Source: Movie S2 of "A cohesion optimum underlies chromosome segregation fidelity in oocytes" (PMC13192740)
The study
The authors compare the first meiotic division in oocytes from female mice of different ages (juvenile, young adult and reproductively aged), and examine the role of cohesin, the protein complex that holds sister chromatids together.

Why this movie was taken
It is the juvenile example of a pair, the other being an oocyte from a young adult (about 3 months old). It shows one live oocyte from a juvenile female (about 3 weeks old; most experiments used the C57BL/6 background), with no experimental change to cohesin mentioned. Chromosomes are labelled with H2B-mCherry (magenta). The grey image appears to be transmitted light. Single panel, 13 frames. The printed clock (hh:mm) runs from -00:30 to 00:30, about 5 min per frame if evenly spaced; 00:00 is anaphase I onset. Scale bar 20 µm.

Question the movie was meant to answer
How do the chromosomes and the cell behave before and after anaphase I onset in an oocyte from a juvenile mouse?

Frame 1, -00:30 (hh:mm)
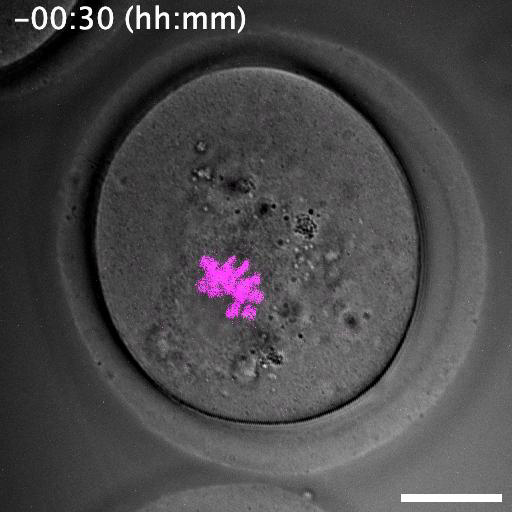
This mouse oocyte is in meiosis I, about half an hour before it separates its homologous chromosomes. The single large cell, roughly 65-70 µm across, sits inside its zona pellucida with a smooth, rounded cortex and no polar body in view. H2B-mCherry marks the chromosomes, which form a compact band with arms projecting from it, as expected of bivalents gathered at a metaphase I plate. The spindle is unlabelled; if its axis lies perpendicular to this band, one pole faces the nearest cortex. The chromosomes are off-centre but still well inside the cytoplasm, so migration to the cortex is probably incomplete.

From other work, each bivalent is two homologues linked by crossovers and held by cohesin along the sister arms. Once kinetochores are attached, APC/C activity destroys securin and cyclin B1, and the freed separase cleaves arm cohesin. Shugoshin-PP2A protects centromeric cohesin, keeping sisters paired until meiosis II. Actin drives the spindle outward, so that division sheds only a small polar body.

The movie tests how synchronously the homologues part, and how the cell behaves alongside, in a juvenile oocyte, for comparison with a young adult. Cohesin itself is not visible here; its state must be inferred from chromosome movement.

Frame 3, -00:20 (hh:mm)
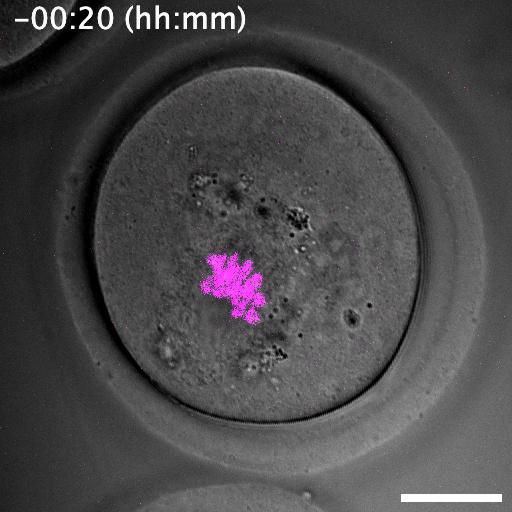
The oocyte is still holding its homologues together at metaphase I. The bivalents keep to a single H2B-mCherry-marked plate, and no set of chromosomes moves off toward either pole. The bivalents shift slightly within it: those at one end, set a little apart from the rest at first, close the gap and rejoin the others, while the plate keeps its length of about 16 µm and turns by roughly 10 degrees. Kinetochore microtubules pulling against intact cohesin could produce such jostling, and a slight spindle rotation probably accounts for the turn.

The plate has not moved measurably toward the cortex, about 25 µm away, which stays smooth and round, so the spindle is not migrating outward appreciably over these ten minutes. Organelle clusters near the spindle shift by about 1.5 µm, little more than the plate itself, so the surrounding cytoplasm is only gently stirred.

In other mouse oocyte work, securin destruction, which runs in step with that of cyclin B1, begins more than two hours before separase becomes active (PMC8280194). The same decline is probably under way here, with too little separase freed so far to part the homologues.

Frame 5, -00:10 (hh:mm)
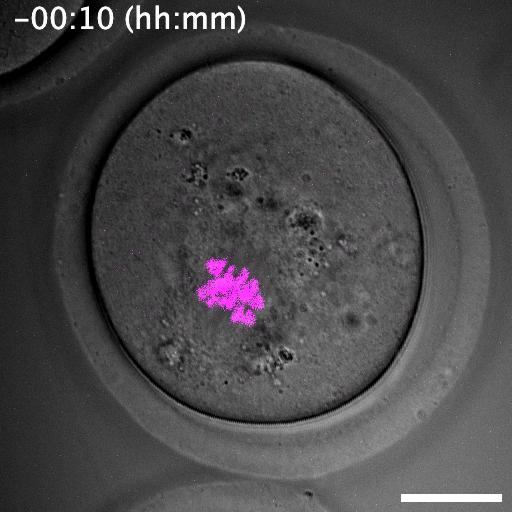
The oocyte is still in metaphase I ten minutes before anaphase onset, and its homologues have not begun to part. The H2B-mCherry-marked bivalents remain one plate, and no group leads toward either pole. They do rearrange: the plate is about 16.6 µm long at -00:15, then shortens to about 15.3 µm and turns back by roughly 10 degrees by -00:10, with the bivalents at one end tucking in and clefts showing around both end groups. Because the plate shortens without splitting, this looks like continued jostling under kinetochore tension, or a small spindle rotation, rather than early loss of arm cohesion.

A smooth, organelle-poor zone lies between the plate and the nearest cortex, with organelle clusters beyond it. This is probably one half of the unlabelled spindle, which would support an axis pointing toward that cortex. The plate shifts only about 1.5 µm, and the cortex shows no bulge or furrow. The slightly wider outline of both cell and zona is more likely a focus change than growth.

In other mouse oocyte work, a separase sensor is cut only in the last 20-30 minutes before polar body extrusion (PMC8280194), so separase here is probably still inhibited or only beginning to act.

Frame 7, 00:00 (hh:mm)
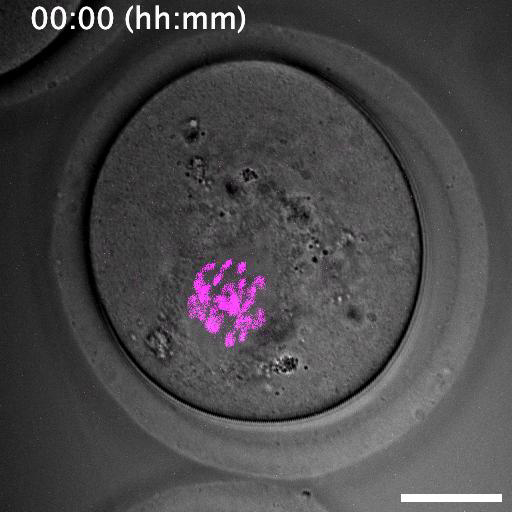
The oocyte has entered anaphase I: its homologues are coming apart, abruptly, within the last five minutes. At -00:05 the bivalents still formed one plate, now at its shortest (about 14.5 µm), with many lying as parallel bars across it, as expected when kinetochores pull homologues toward opposite poles. By 00:00 that plate has broken into discrete H2B-mCherry-marked bodies spread over about 17 µm, some displaced toward the nearest cortex and others toward the cell interior. This abruptness suggests that separase has cleaved arm cohesin on many bivalents almost together, letting stored tension part them.

Two clean sets have not yet formed. A dense knot of chromosomes still occupies the middle, which could be bivalents that have not parted, homologues only just separating, or overlap in a tilted spindle. Individual sister chromatids cannot be resolved, so centromeric cohesion cannot be judged.

The chromosome mass has moved about 2-3 µm cortexward over these ten minutes and now lies about 21 µm from the nearest cortex, so the spindle is probably edging outward as anaphase starts. The cortex remains smooth, with no furrow, so chromosome separation precedes visible cytokinesis.

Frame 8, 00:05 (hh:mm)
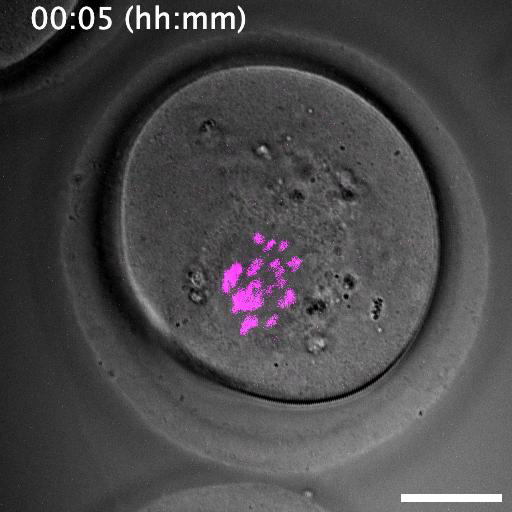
The oocyte is carrying anaphase I forward, but unevenly: many H2B-mCherry-marked chromosomes have resolved into small separate bodies, probably homologues each still made of two paired sisters. They now lie over about 21 µm, with a dense group toward the nearest cortex and a looser arc toward the interior. The dense group keeps larger bodies that could be bivalents still joined, and chromatin continues through the middle with no clear gap, so some homologues may be lagging, or the two sets may overlap in a tilted spindle. Many bivalents thus began parting almost together, but five minutes has not given two tidy sets.

The cell surface now responds too. The cortex facing the chromosomes has flattened and the cell outline has shifted about 5 µm within an unmoved zona, widening the gap on that side, while the opposite cortex stays rounded. Actomyosin tension, perhaps tuned by signals from the nearby spindle and chromatin, could cause this; a focus change or rolling of the cell explains the altered rim contrast and rearranged organelles but less easily the one-sided flattening. The chromosomes moved inward with the cell, so this is not spindle retreat. No furrow or polar body is visible.

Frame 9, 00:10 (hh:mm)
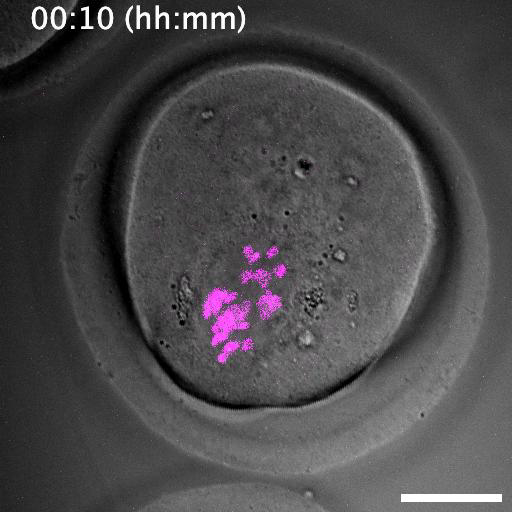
The oocyte is drawing its chromosomes into an outer and an inner group, but the division between them is unequal, while the cell end that holds them pushes outward. The H2B-mCherry-marked outer group is a dense mass and has advanced about 6 µm toward the nearest cortex; the looser inner group followed by only about 3 µm, so the whole array now spans about 25 µm, which fits anaphase pulling plus spindle elongation. The outer mass carries about two thirds of the chromosome signal, where fully parted homologues would give about half. Some homologues within it are therefore probably still unparted, although overlap in depth could also skew the balance. A larger body near the gap also keeps the inner group from being clean.

The cortex flattened at 00:05 has rounded out again, keeping about 10 µm from the outer group, so cortex and chromosomes moved outward together. The opposite-side flank has now straightened instead, tapering the cell toward its spindle end. In other mouse oocytes, formin-built actin drives the spindle outward after anaphase onset and makes the membrane protrude (PMC6168559); that, with contraction of the flanks, could produce this shape, though rotation could contribute. No definite furrow is visible.

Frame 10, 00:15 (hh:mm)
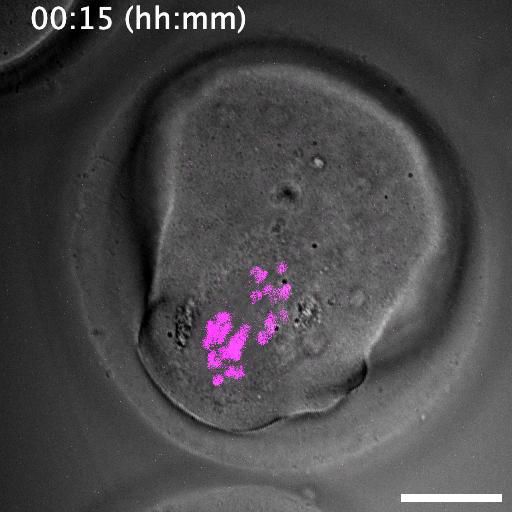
The oocyte has begun cytokinesis: its cortex is constricting around the spindle region as the cell end holding the outer chromosomes bulges toward the zona. Both flanks draw in, one becoming concave, and sharp notches mark the base of the bulge on either side. A line between the notches passes roughly between the two H2B-mCherry-marked groups, as expected if the spindle midzone and centralspindlin-RhoA signalling position an actomyosin ring. The lobed, folded cortex on the bulge suggests uneven tension.

The outer group moves about 5 µm outward and the inner group nearly as far, along with nearby organelle clusters. Most of this is therefore bulk movement of spindle and cytoplasm, driven by actin behind the spindle, by the contracting flanks, or both, with little added separation.

The chromosomes remain unevenly shared. The outer group holds about 70% of the signal and includes thick bars lying along the division axis and reaching back toward the constriction, as unparted bivalents under tension would. The larger body near the gap now appears as several smaller ones on the inner side, a few of them close to the constriction plane. Lagging therefore remains likely. At about 45 µm, the bulge is still far wider than a typical polar body, so the ring must narrow considerably.

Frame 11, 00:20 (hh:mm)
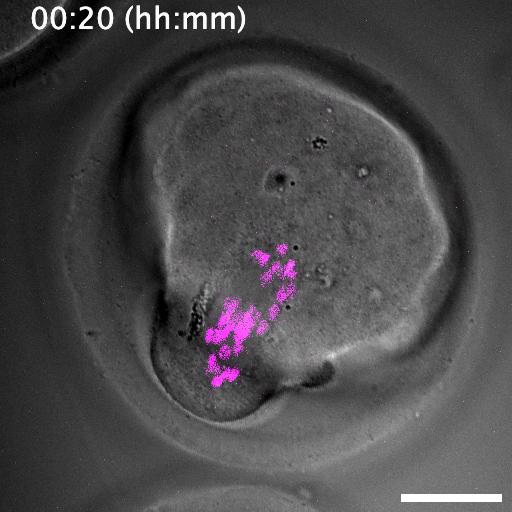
The oocyte's constriction is tightening quickly, turning the broad bulge into a recognisable nascent polar body, while a large share of the chromosomes is left at its neck. The base narrows from about 45 to about 30 µm, and only a small fold of the former shoulder remains beside it. The flank next to that fold has refilled and rounded, while the inner chromosomes and nearby organelles move about 3-4 µm back into the cell. Actomyosin contraction at the base is probably squeezing cytoplasm back into the future egg, which would keep the polar body small.

The H2B-mCherry-marked array stretches from about 28 to 32 µm end to end, because the inner chromosomes recede while the outermost ones hold their place deep in the bulge. The dense part of the outer group does not stay with those outermost chromosomes. It shifts about 3-4 µm inward, close to the constriction, as thick bars aligned with the division axis, and a chain of single bodies links it to the inner group. Three populations are thus emerging, two toward the poles and one between them, as expected if several homologue pairs are still joined and pulled from both sides, although a tilted or rotating spindle could project in a similar way.

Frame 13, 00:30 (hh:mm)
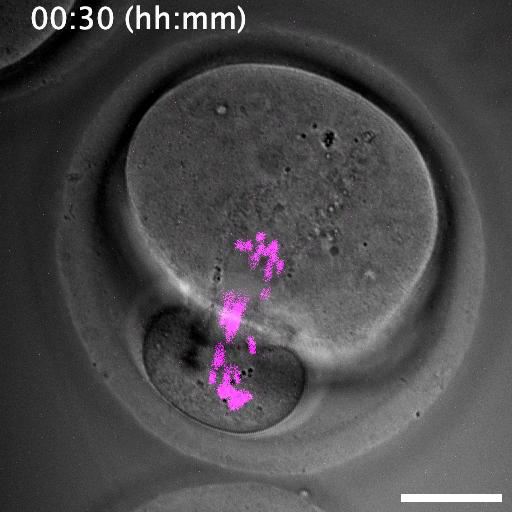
The oocyte has nearly finished pinching off a polar body, but its chromosomes have not divided into two clean sets. By 00:25 a dense H2B-mCherry-marked clump of about 9 by 6 µm stands apart at the constriction, with roughly a quarter to a third of the chromosome signal, while other chromosomes gather deep in the polar body and in the egg. By 00:30 the clump still straddles the boundary and has become a longer, narrower streak along the division axis (about 10 by 5 µm), as if pulled from both poles or squeezed by the closing ring. The most poleward groups have moved apart by another 4 µm in these ten minutes, and most of the chain trailing the inner set has joined it.

The clump is thus probably lagging chromatin. It fits homologues still joined by uncleaved arm cohesin, but faulty kinetochore attachments or DNA entanglement could also hold them back. Overlap in depth remains possible, though no clear gap has opened at any point.

Cytokinesis has gone ahead regardless. The egg side rounds up smoothly and the shoulder fold disappears, probably as ingression completes and cortical tension evens out, and the polar body becomes a separate-looking oval of about 33 by 21 µm. Completed abscission cannot be confirmed.

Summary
A mouse oocyte in meiosis I must part its homologues while giving up little cytoplasm. In other work, separase cleaves arm cohesin, actin drives the spindle outward again after anaphase onset (PMC6168559), and actomyosin pinches off the polar body. From -00:30 to -00:05 this oocyte held its H2B-mCherry-marked bivalents in one off-centre plate, which jostled without splitting, under a smooth cortex. By 00:00 the plate had broken into bodies spread over about 17 µm, probably because arm cohesion was lost on many bivalents nearly together, but a dense knot stayed in the middle. At 00:05 the array spanned about 21 µm with no clear gap, and the nearest cortex briefly flattened. From 00:10 to 00:15 the outer group held about 70% of the chromosome signal, and the cell end carrying it pushed outward. Flanks drew in and notches formed at 00:15; the base narrowed from about 45 to 30 µm by 00:20. By then a dense part of the outer group was dropping back to the neck, and at 00:25 and 00:30 it stood as a separate clump on the division plane, between chromosomes in the egg and in the polar body.

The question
The movie answers this well for one cell. It shows a stable plate before onset, abrupt break-up within one five-minute interval (-00:05 to 00:00), cortical reshaping (00:05 to 00:15) and polar body formation (00:15 to 00:30). Segregation is abnormal: homologues begin to part, but a large share of chromatin lags and ends at the division plane while cytokinesis proceeds. The young adult partner movie gives a useful contrast. There, two nearly equal sets (about 54:46) stood about 11 µm apart by 00:05, and the polar body bulged at 00:05 and was pinched in by 00:15, with no chromatin between the sets. Here no comparable gap opened by 00:30, and the bulge came about ten minutes later. The movie cannot show cohesin's state or final chromosome numbers, depth is hidden, and one oocyte of each age cannot establish an age effect.

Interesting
1. The dense chromatin at the division plane, about a quarter of the signal, narrows into a streak by 00:30. Uncleaved arm cohesin, DNA entanglement or faulty attachments could hold homologues back. I am fairly confident that it lags and unsure why. Three-dimensional imaging with kinetochore labels, a separase sensor and Rec8 staining, followed by chromosome counts in egg and polar body, would separate these.

2. The furrow closes on a plane still occupied by chromatin. This suggests, as a guess, that lagging homologues do not stop cytokinesis once the cell has committed to anaphase. The later bulge than in the partner could mean that joined homologues slow spindle elongation or its outward migration. Labelled spindles and F-actin in many oocytes of both ages, with lagging scored for each, would test whether the delay goes with lagging.

3. The polar body measures about 33 by 21 µm in this view, rounder than the partner's 36 by 16 µm and perhaps 15-25% larger in section. The plate's position before anaphase does not explain this, because it lay about 22 µm from the nearest cortex in both at -00:05. In other oocytes, slow spindle movement after anaphase onset lets the furrow cut deeper and take a larger piece (PMC7341875), which could apply here. Volumes across many oocytes, set against spindle speed after onset, would test this.

